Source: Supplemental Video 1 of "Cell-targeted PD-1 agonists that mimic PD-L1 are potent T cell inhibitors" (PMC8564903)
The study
The authors build bispecific molecules (ImmTAAI) that attach to a peptide-HLA complex on target cells and engage the PD-1 receptor on T cells touching them, and test in human cell co-cultures whether they change T cell behaviour.

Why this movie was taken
It is the co-culture without any ImmTAAI; a companion movie has 1.6 nM of one added. Targets are EndoC-βH2 human pancreatic beta cells expressing HLA-A2 and the nuclear label NucLight Red (shown red/orange). In this assay they are pulsed with a preproinsulin peptide (PPI 6–14), then mixed about 1:1 with human CD8+ T cell clone 4b, which recognises that peptide and was transduced to express PD-1. No label is described for the T cells. Single panel: red fluorescence over a grey transmitted-light image, Incucyte S3. Printed clock runs from 0d 0h 0m to 4d 18h 0m; about 39 distinct frames, so roughly 3 h apart (inferred). Scale bar 400 µm; printed field 1.20 x 0.80 mm.

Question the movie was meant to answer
What happens over several days to the number, appearance and arrangement of red-labelled target cells cultured with these T cells?

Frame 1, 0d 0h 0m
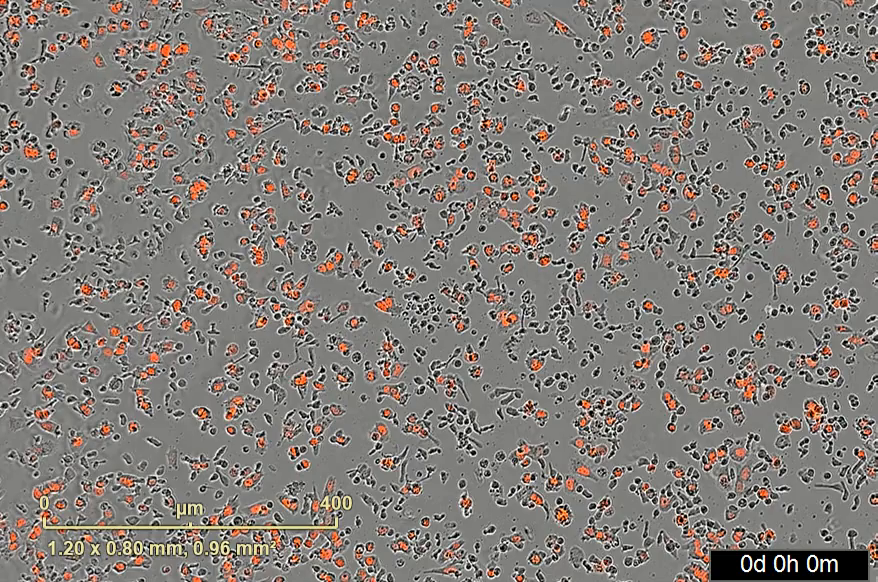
The system is a killing assay between human beta cells and the T cells that can recognise them. The EndoC-βH2 targets display the pulsed preproinsulin peptide in HLA-A2, and NucLight Red marks their nuclei. In CD8+ T cells generally, receptor binding to such a complex builds a synapse and triggers release of perforin and granzymes, along with interferon-γ. PD-1 restrains that signalling only when it is engaged. Clone 4b carries PD-1, but no ImmTAAI is present here to engage it at the target surface, so this co-culture shows what the T cells do without that brake, apart from any PD-1 ligand the beta cells themselves make.

At clock zero the targets are still numerous, spread across the field singly and in small, loose groups. Some are flattened or angular, as attached cells are, and others are rounded. Among them lie many small unlabelled cells, probably the T cells; several are elongated or tailed, a shape typical of crawling lymphocytes. Many already press against labelled cells, some ringing them, so encounters have begun, though contact alone does not prove recognition. Rounding could be early injury or incomplete attachment, so loss of labelled nuclei over the coming days will be the more telling readout.

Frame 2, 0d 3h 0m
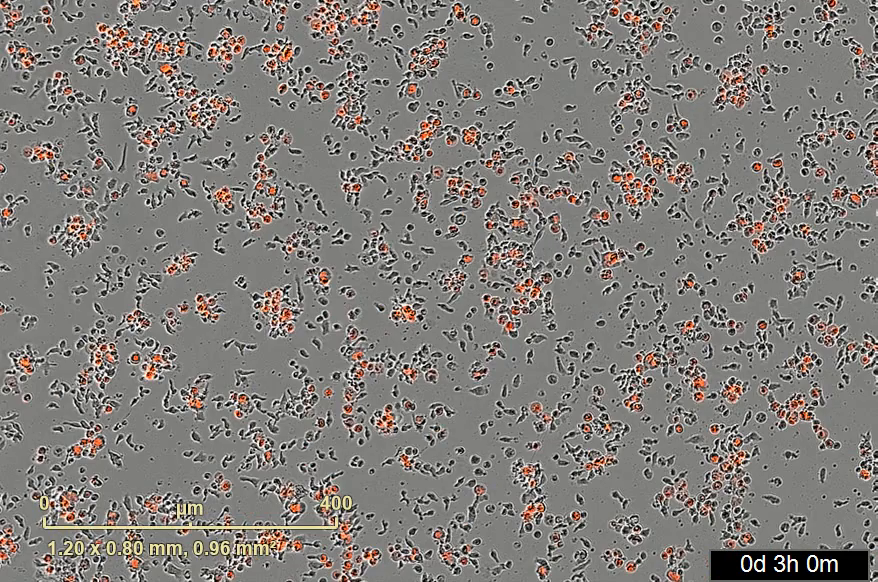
Within three hours the beta cells have lost their hold on the dish and been drawn into compact clusters with the T cells. Labelled cells that were scattered, many of them flat or angular, are now mostly rounded and packed in knots fringed by unlabelled cells, with clearer ground between. Because spread targets have become scarce, incomplete attachment now explains the rounding less well than active retraction.

In other killing assays, granzymes and caspases dismantle a target's cytoskeleton and adhesions within hours, while activated T cells grip targets and each other through LFA-1 and ICAM-1. Both probably operate here, with crawling T cells tugging loosened targets together, though beta cells also aggregate on their own and this movie has no T cell-free control. Many elongated unlabelled cells still roam between clusters.

NucLight signal looks weaker and patchier in many targets, perhaps from early nuclear damage, but rounded, stacked cells also leave focus. Many labelled nuclei persist, so death is suggested rather than shown.

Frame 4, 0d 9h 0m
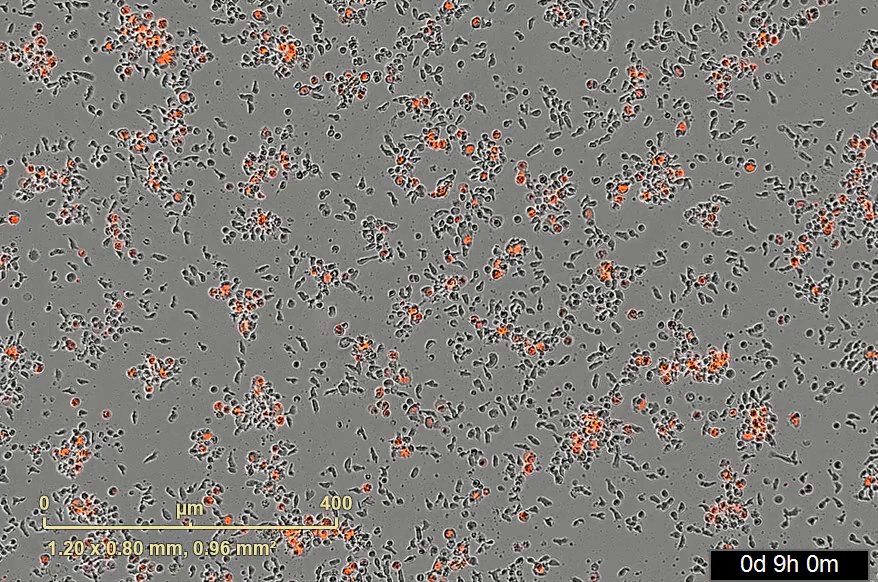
The beta cells stay rounded and clustered, with no return to a spread, attached form, so the retraction seen by three hours has lasted. The clusters themselves are restless: between the three-hourly frames they shift, merge and change outline, as expected if the targets have little grip on the dish and motile T cells push and pull them.

Labelled nuclei look somewhat sparser by nine hours, and fine specks are more obvious between the clusters. That fits some targets dying and shedding fragments, but many nuclei persist, and stacking or drift across the field could hide or remove others. Some clusters now hold many unlabelled cells with only a few labelled ones among or around them. These are probably T cells gathered on targets and on each other, though dead targets that have lost NucLight would look similar.

Many elongated, unlabelled cells still lie in the open ground, so part of the T cell population remains motile and free to meet new targets. In other assays, single CD8+ T cells kill several targets in turn, but frames this far apart cannot show that here.

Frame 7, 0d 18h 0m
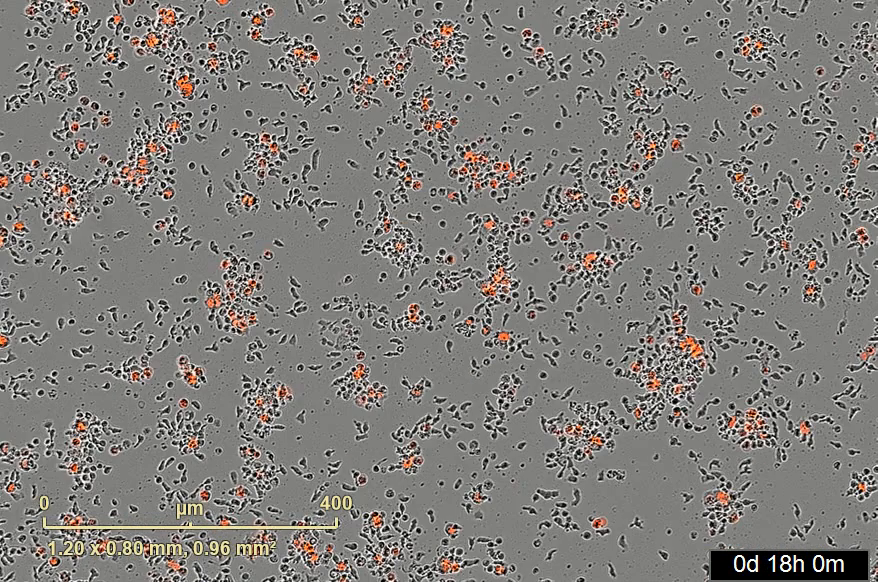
The co-culture is consolidating into fewer, larger clusters in which unlabelled cells increasingly outnumber beta cells. In the right half of the field, neighbouring clusters draw together between 9 and 15 h into one large mass. By 18 h its centre is mostly unlabelled cells, with NucLight-positive nuclei confined to a few patches. A nearby cluster, rich in labelled nuclei at 12 h, also holds fewer by 18 h.

This fits gradual target loss while T cells stay gathered around the survivors, a slow attrition rather than a sudden collapse. Stacking can hide nuclei, and dead, unlabelled targets could pass for T cells, so the decline remains provisional. Activated CD8+ T cells are known to adhere to one another through LFA-1 and ICAM-1, and their interferon-γ can raise ICAM-1 and HLA class I on beta cells; both could strengthen clustering here. Division may add T cells later, but none can be identified here. Elongated cells still lie between clusters, so some T cells probably remain motile.

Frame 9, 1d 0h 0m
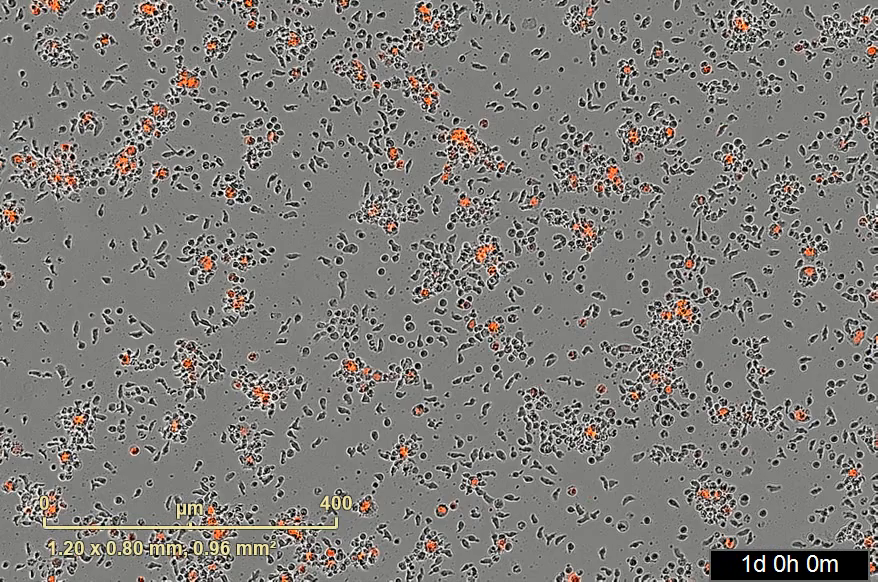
The beta cells are still being lost, and the clusters are now breaking up as well as merging, so the consolidation I described at 18 h was not a one-way trend. A cluster left of centre, rich in NucLight-positive nuclei at 18 h, has become two smaller groups with only a few labelled nuclei each. Another, beside the large mass at right, loosens by 21 h and keeps only scattered labelled cells. The large mass itself stretches into a looser strand, with its labelled cells mostly at the ends and unlabelled cells between.

Losses in several separate clusters make focus or drift a weaker explanation than gradual killing, though death itself is not directly marked. In other systems, a CD8+ T cell lets go once its target's caspases activate, which could free T cells here as targets die. Many elongated unlabelled cells do lie between clusters, but release cannot be traced at this interval. The remaining compact labelled patches may be survivors, or dying targets whose nuclei have condensed.

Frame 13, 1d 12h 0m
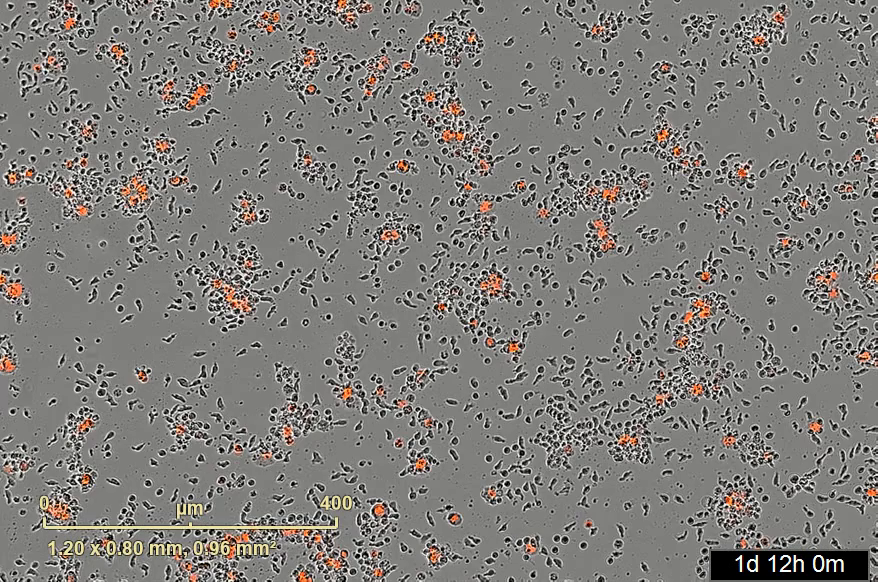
The loss of beta cells has halted, and T cells and targets keep regrouping into shared clusters. Over these twelve hours the NucLight-positive area stops falling and turns up by about a fifth, most of it after 6 h into the day, while the number of separable labelled spots stays nearly flat. Left of centre, three small clusters, each with its own labelled core, draw together by 3 to 6 h into the day, join by 9 h, and by 12 h form one mass with a band of labelled nuclei wrapped in unlabelled cells. A cluster below them, still labelled at 6 h, is no longer at its place by 9 h, whether dispersed or absorbed by a neighbour.

Crawling T cells probably bridge and drag poorly attached targets. In other systems, CD8+ T cells that meet antigen release CCL3 and CCL4, recruiting more T cells, which would favour this layout. More area without clearly more nuclei could mean that surviving nuclei are flattening or coming better into view, rather than that targets have already multiplied.

Killing has probably slowed, although a low rate could be masked by this recovery. Labelled cells also move between clusters, so one cluster's gain or loss says little unless the whole field follows it.

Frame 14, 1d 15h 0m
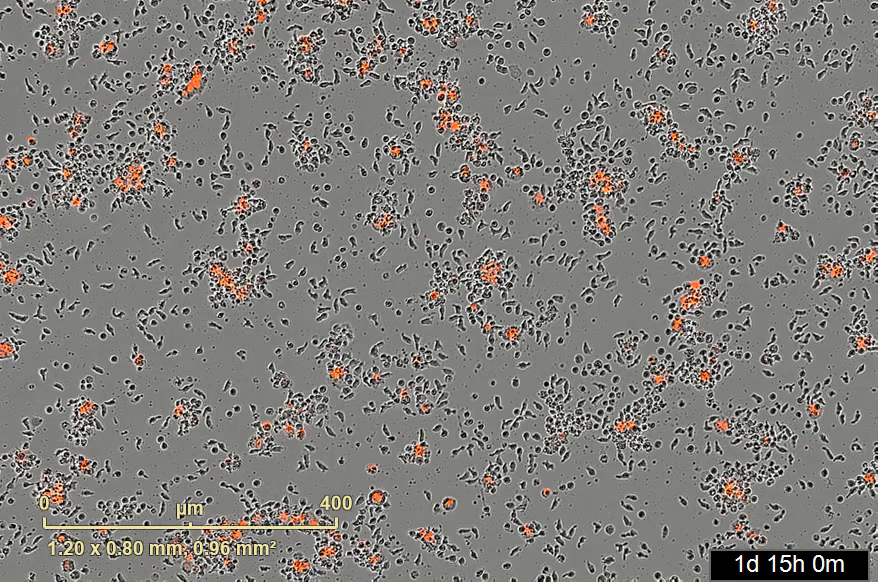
The beta cells hold roughly steady over these three hours, while the unlabelled cells around them, probably T cells, keep rearranging. In the mass left of centre, the band of NucLight-positive nuclei survives almost unchanged, but one labelled knot at its edge pulls away, and a string of cells now links the mass to the small cluster above. Farther left, unlabelled cells fill more of the gap between two neighbouring clusters, whose labelled cores stay apart. Elongated cells also line up in short chains in open ground, suggesting motility persists.

Stable cores inside a shifting mantle suggest slower killing than on the first day. Inner targets may be hard to reach, or pulsed peptide may be leaving HLA-A2. Interferon-γ is also known to raise PD-L1 on beta cells, which could engage clone 4b's PD-1 even without ImmTAAI. Dying cells that retain NucLight would look similar, so persistence does not prove survival.

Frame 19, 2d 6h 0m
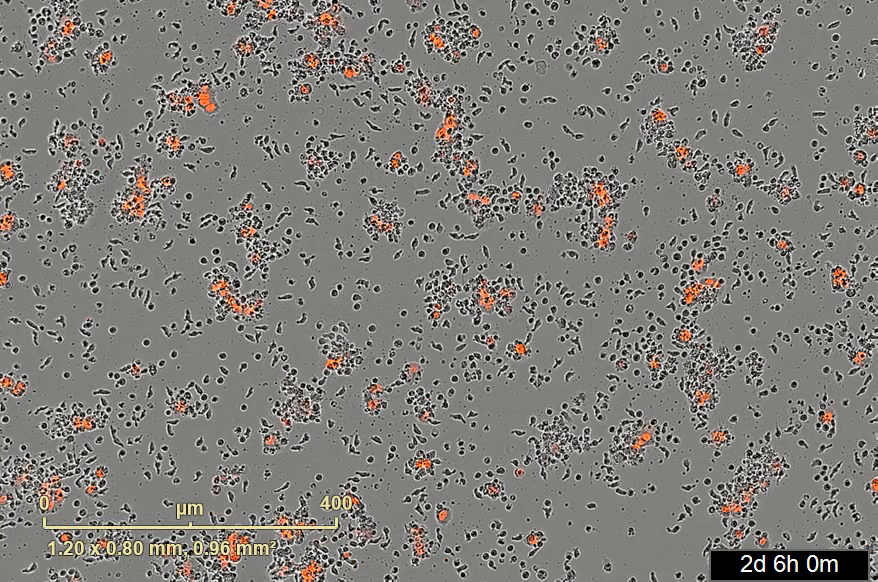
The surviving beta cells are holding on in tighter, better separated groups, while the T cells' grip on some of them loosens. Left of centre, the band of NucLight-positive nuclei persists throughout but loses much of its unlabelled mantle, and the string that linked it to the cells above detaches. Farther left, the unlabelled cells bridging two clusters withdraw by 2d 0h, so the joining I described at 1d 15h was temporary. Elsewhere merging continues: targets in the upper centre form a longer chain.

Overall labelled area creeps up by about 5% and now stands roughly 30% above its level at 1d 0h, so losses no longer exceed whatever restores the signal. Some labelled groups look brighter and more compact, perhaps through beta cell adhesion, though stacking also concentrates signal. Other clusters are mostly unlabelled with faint NucLight, consistent with past losses.

More unlabelled cells between clusters are now rounded and somewhat smaller, though elongated ones remain. T cells may be losing polarity as peptide or cytokine support wanes, or some may be dying; dividing lymphocytes also round up.

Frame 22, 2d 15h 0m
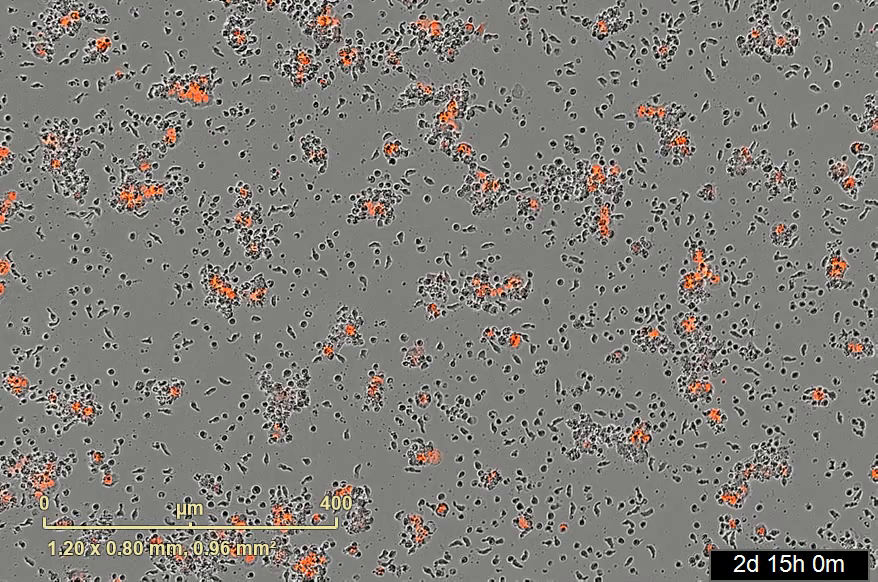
The beta cell population is recovering ground even though T cells keep remodelling its clusters: NucLight-positive area rises by about 15% over these nine hours. Left of centre, the labelled band regains a thicker fringe of unlabelled cells by 2d 12h, then splits by 15 h into a large and a small labelled group. The loosening I described at 2d 6h was therefore partly reversible. Elsewhere, a mostly unlabelled cluster in the lower right-centre bridges to a labelled neighbour, and two labelled knots in the upper right draw together.

At upper left, broad nuclei now sit beside a smooth, pale margin that resembles flattened cytoplasm, so some targets are probably regaining a grip on the dish. Spreading enlarges each nucleus in view, and EndoC-βH2 cells also divide, doubling in about five days in ordinary culture (PMC4178124); either could raise the labelled area.

Recovery is not universal. One small cluster beside the upper-right knots, brightly labelled at 9 h, keeps its granular, mostly unlabelled body but shows only faint NucLight by 15 h. That is probably a local kill, though focus or a departing target would look similar. Elongated T cells remain common, which argues against wholesale loss of motility.

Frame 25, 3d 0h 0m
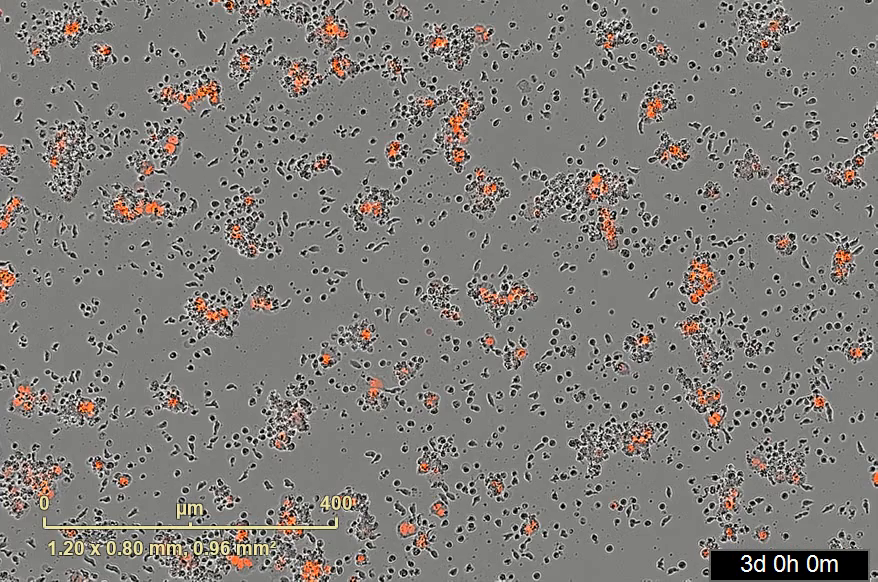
The co-culture is in a slow, shifting balance: T cells rearrange their contacts with the remaining beta cells without visibly clearing them. Overall NucLight-positive area is level over these nine hours, a pause in its rise. In the upper right, the two labelled knots I described drawing together separate again, while the neighbouring cluster that had lost its label stays dim and granular, which strengthens the case that its target died. The mass below them partly unravels, its unlabelled middle thinning, while the labelled strand at its upper end packs into a compact ball by 2d 21h. A labelled cluster near the centre divides by 21h and rejoins by 3d 0h. The split left of centre, in contrast, lasts and widens.

Labelled targets tend to stay together while the unlabelled cells around them redistribute. Beta cells probably cohere through E-cadherin, whereas T cell contacts are weaker and turn over. Waning peptide or induced PD-L1 could limit killing, but neither is measured here.

A few targets carry larger, smoother oval nuclei, some within pale, thin cytoplasm. Flattening of living beta cells against the dish explains this shape better than swelling, though the faintest could be damaged or out of focus. Elongated T cells persist alongside many rounded ones.

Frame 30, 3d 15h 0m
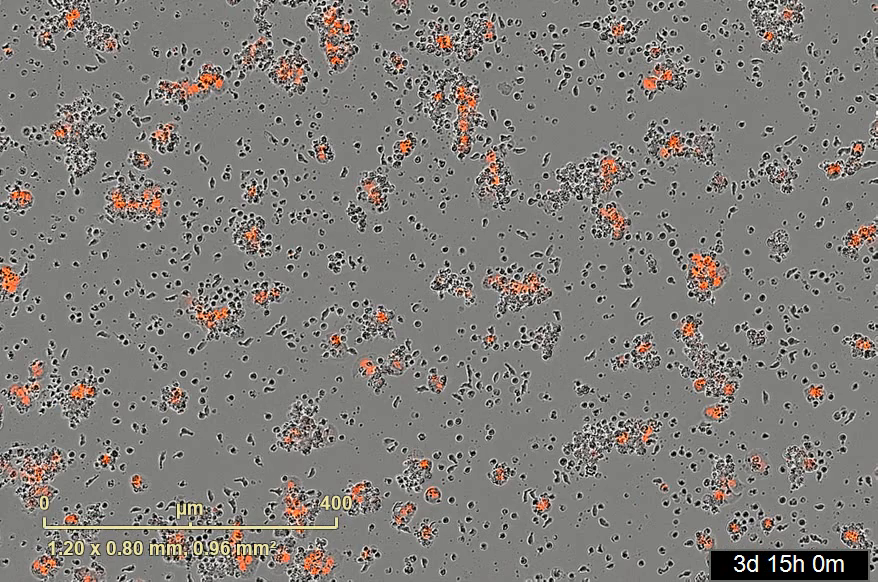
The beta cells are slowly gaining, with most targets held in cohesive groups and only an occasional one apparently lost: NucLight-positive area rises by about 9% over fifteen hours. The clearest candidate kill is in a small cluster right of centre: its labelled target is still evident at 3d 3h, fades by 6h, and the unlabelled cells left behind stay essentially dark through 15h. That persistence makes a brief focus shift less likely, though the target could have left between frames.

Elsewhere the targets move as groups. Two labelled clusters at the top merge into one band by 12h, and the lower labelled strand of the mass right of centre separates from its partner by 6h and packs together. In the upper right, the dim, granular cluster that lost its label on day two shifts against a labelled neighbour by 3h and stays attached. It is probably dead target material with some T cells on it, so this contact is weak evidence that T cells are holding a live target.

The compact ball at right stays strongly labelled and gains a smooth, pale rim with more faint nuclei in it. This looks like beta cells spreading out from the ball rather than blebbing. Waning peptide, induced PD-L1 or T cell exhaustion could each explain the sparse killing.

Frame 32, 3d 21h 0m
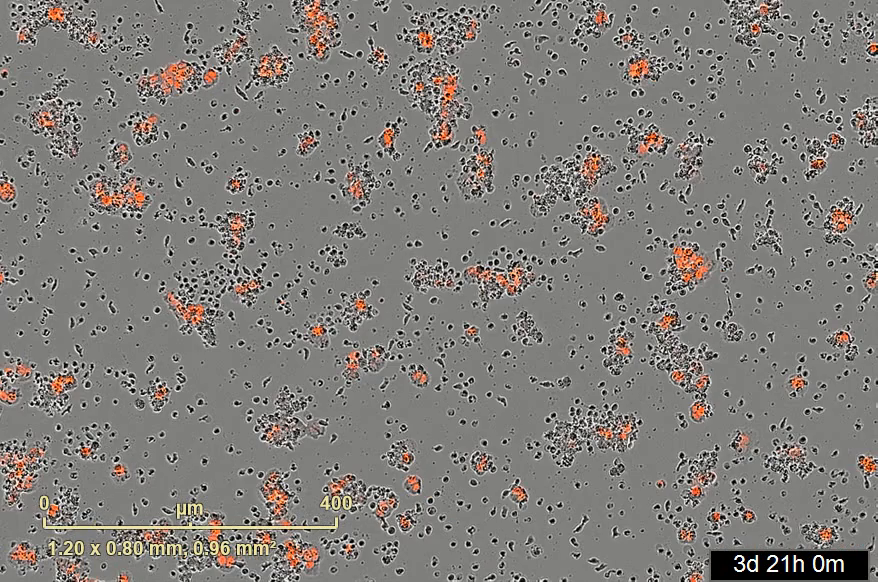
The beta cells are spreading and gaining area while cluster contacts keep changing: NucLight-positive area rises by about 8% in six hours. In the band at upper left, labelled nuclei go from a thin chain to a broad mass in which many look larger and paler, as nuclei do in flattened, attached cells, while one labelled knot at its end separates. The compact ball at right keeps its nuclei and its smooth, pale rim, which fits cells spreading at its edge.

In the upper right, the dim, granular group that had stayed attached to a labelled neighbour is separate by 21h, leaving the target nuclei still bright. Because this group descends from a cluster that lost its own NucLight on day two, it is probably mostly dead target material with T cells on it. Its parting therefore says little about whether T cells release live targets without killing them.

Beside a mostly unlabelled cluster below centre, a pale body holds only faint, diffuse NucLight. It could be leakage from a dying target or a thinly spread beta cell with a weakly labelled nucleus, and nothing here separates the two.

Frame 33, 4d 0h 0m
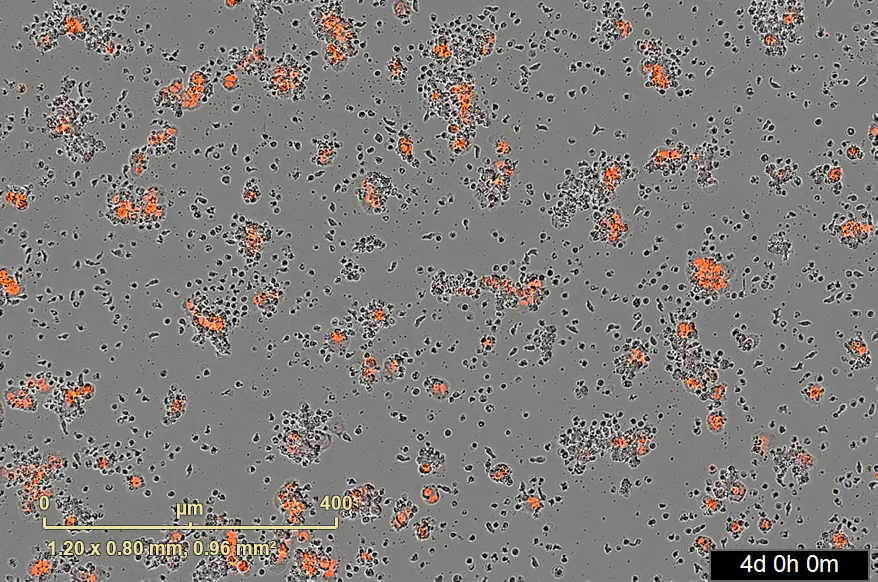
The beta cells hold their gains while contacts at the cluster margins come and go; NucLight-positive area is unchanged over these three hours. Almost every cluster is displaced by the same amount, a shift of the imaged field, so only changes between neighbours count as cell movement. In the upper right, the dim, granular group that had separated from a bright target by 3d 21h meets it again, so that departure was not final. Near the centre, another mostly unlabelled cluster closes its gap with the labelled chain beside it. Crawling T cells may be dragging these groups together, but since the upper-right group is probably dead target material, repeated contact need not mean repeated recognition.

Beta cell cohesion is not permanent either: the broad mass at upper left opens into smaller labelled clumps, perhaps pulled by attached T cells or parting as its cells spread and move. The compact ball at right stays intact. No field-wide loss of label accompanies these rearrangements, so any killing in this interval is too sparse to register.

